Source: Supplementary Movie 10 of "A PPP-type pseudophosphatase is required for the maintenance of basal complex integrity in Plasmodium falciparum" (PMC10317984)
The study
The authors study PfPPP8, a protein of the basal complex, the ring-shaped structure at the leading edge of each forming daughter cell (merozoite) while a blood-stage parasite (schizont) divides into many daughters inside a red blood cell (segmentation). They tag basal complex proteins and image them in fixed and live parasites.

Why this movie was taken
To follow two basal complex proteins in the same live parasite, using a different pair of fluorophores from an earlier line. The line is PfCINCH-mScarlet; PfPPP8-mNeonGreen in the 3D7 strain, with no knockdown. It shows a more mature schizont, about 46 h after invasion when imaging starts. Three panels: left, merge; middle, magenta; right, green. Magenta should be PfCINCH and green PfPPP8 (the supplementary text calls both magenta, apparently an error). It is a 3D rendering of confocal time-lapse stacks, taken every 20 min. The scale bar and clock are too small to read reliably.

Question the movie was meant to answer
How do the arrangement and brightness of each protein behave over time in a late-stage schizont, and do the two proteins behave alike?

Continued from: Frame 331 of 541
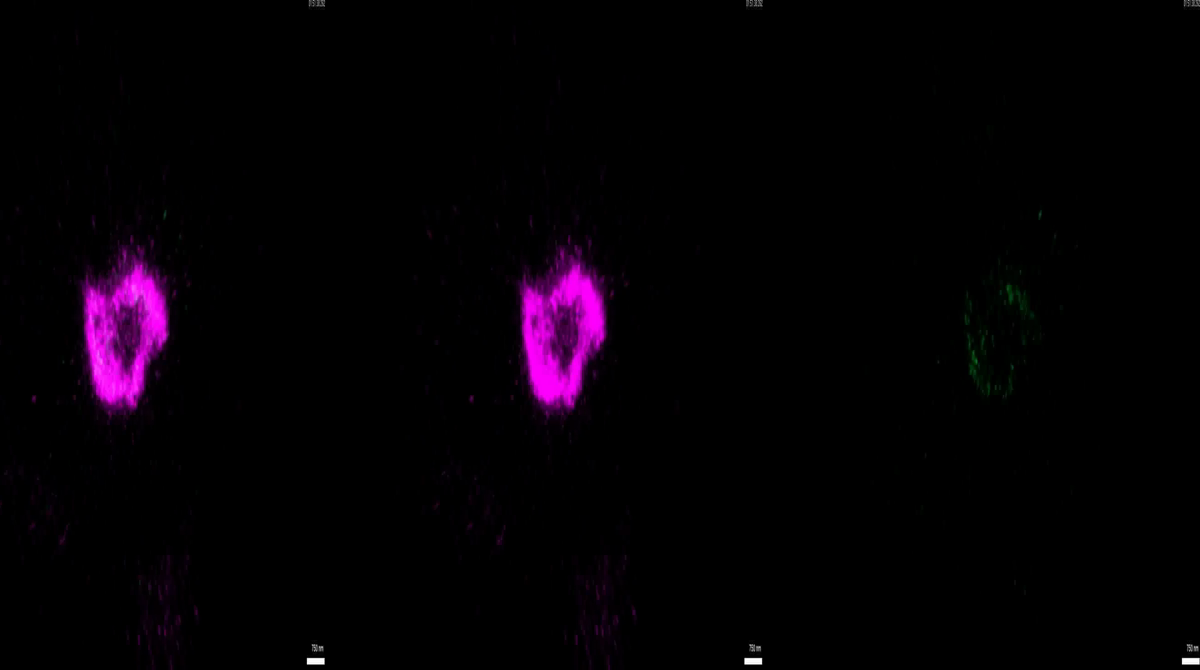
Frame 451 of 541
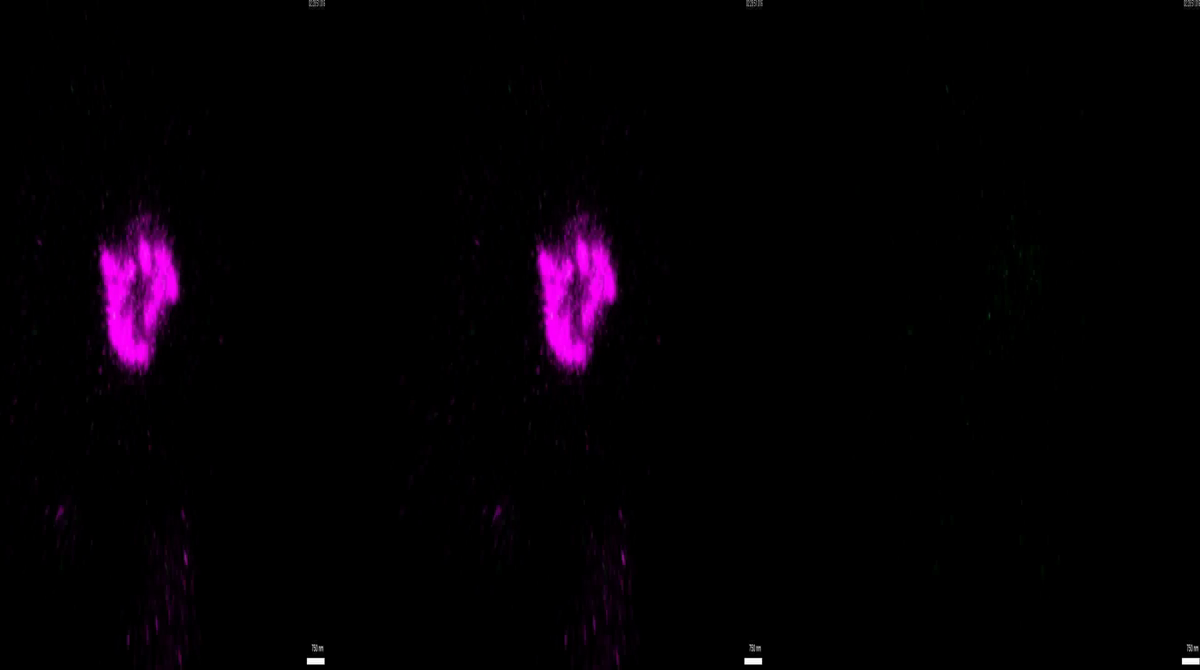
The schizont has passed through two more probable time points and now has almost no detectable PfPPP8, while PfCINCH stays bright. PfPPP8's sparse grains nearly vanish at the first step and remain barely visible after the second, so the proteins clearly no longer behave alike. No new PfPPP8 pool appears, leaving degradation, or release and dilution below detection, as the likeliest fates; PfPPP8 may no longer be needed in rings at this stage. Bleaching could add to the later dimming, and the outside PfPPP8 speck I cited as a control has gone too.

PfCINCH still outlines a compact shell, so the basal complexes have not broken up with PfPPP8's loss. The shell shortens at the first step, then lengthens slightly and narrows as a strand splits the shrinking hollow, which looks more like daughters shifting around a smaller shared space than steady compaction. Individual rings remain unresolved, so final contraction is not shown, and the intact cluster gives no sign of egress.

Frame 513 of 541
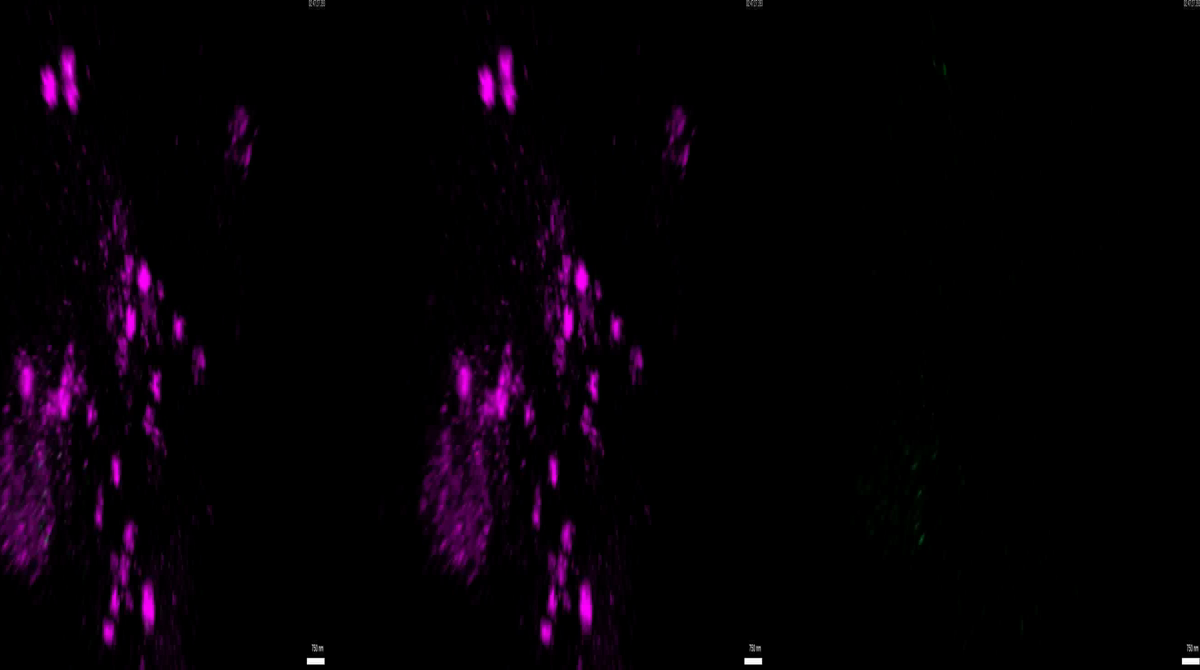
The schizont has almost certainly egressed: the parasite and red cell membranes have opened and the daughters have scattered. The compact PfCINCH shell stays unchanged until a single late step, probably one 20-min interval, and is then replaced by separate bright spots spread well beyond its former outline. Egress is known to take seconds to minutes, so its course falls between stacks.

Each compact spot is probably the basal complex of one or a few free merozoites. If so, segmentation had finished and PfCINCH stays with the daughters after separation. The spots show no openings, which fits fully contracted rings, though such small rings might not be resolved.

PfPPP8 remains almost undetectable at the spots, so its loss preceded release and was not caused by it. A dimmer, grainy mass beside the spots shows faintly in both channels. It may be the residual body with the hemozoin-filled food vacuole, which would suggest autofluorescence, but unreleased material or a neighbouring cell is possible.

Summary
In segmentation, one multinucleate schizont is cut into many merozoites. From other work, each daughter's basal complex widens until about 46 h after invasion, then contracts and ends at the merozoite's base (PMC11175456). The movie holds ten time points: the pattern and the on-screen clock's digits change together nine times, about 60 frames apart after the first. Taking 20 min per step gives the times below.

From 0 to about 80 min (frames 1–271), PfPPP8 and PfCINCH shared one set of structures. Open rings were clearest early on; later they formed a shell around a hollow, probably residual cytoplasm and food vacuole. Most change within each interval came from the rotating view. Across time points the field shrank: in comparable face-on views its PfCINCH area fell by roughly 60% between about 20 and 140 min, mostly after 40 min. At about 100 min (frame 272) PfPPP8's displayed signal fell by more than half, then by about 90% more at 120 min (frame 331), and was barely detectable by 140–160 min. PfCINCH stayed bright in a compact shell. At about 180 min (frame 512), it lay in some 20–30 scattered spots, almost certainly on released merozoites.

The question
The two proteins behave alike at first, then diverge. Both occupy the same structures at high levels through frame 271, although PfCINCH already brightens modestly at about 60 and 80 min while PfPPP8 does not. From frame 272, PfPPP8 falls in steps and nearly disappears, while PfCINCH persists in the compact shell (frames 301–451) and in spots after probable egress (frame 513).

The movie answers clearly that their brightness diverges before egress, in this one cell. Bleaching is unlikely to be the main cause. In the paper's line with the fluorophores swapped, PfPPP8-mCherry also fades while PfCINCH-mNeonGreen stays bright, and in one field a younger schizont gains PfPPP8 as its older neighbour loses it. Arrangement is answered only partly: the rings compact as a group, but rotation, axial blur and 20-min gaps hide individual contraction.

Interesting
First, PfPPP8 falls across the whole shell within about two intervals and no pool appears. In other work, the basal complex proteins PfMyoJ and PfSLACR instead move unevenly into the residual body and stay in the schizont (PMC11175456). PfPPP8 is therefore probably degraded, or released and diluted, perhaps on one schizont-wide cue. Confidence is moderate for loss, low for the cue, because rings are unresolved. Imaging every 1–2 min, with proteasome inhibition and PfPPP8 blots, would test timing and fate.

Second, PfCINCH brightens as the field shrinks, but its total displayed signal does not rise. That favours concentration in contracting rings over recruitment. Confidence is low, because the rendering clips bright signal. Summed intensity from the raw stacks would settle it: concentration conserves the total, recruitment raises it.

Third, bright PfCINCH spots persist after probable egress, beside a dim grainy mass. The spots' number fits the 16–36 daughters known for one schizont (PMC11175456), so PfCINCH probably remains at each merozoite's basal end; the mass may be residual body. Confidence is moderate for the spots, low for the mass. Membrane and DNA dyes, brightfield hemozoin and untagged controls would identify both.

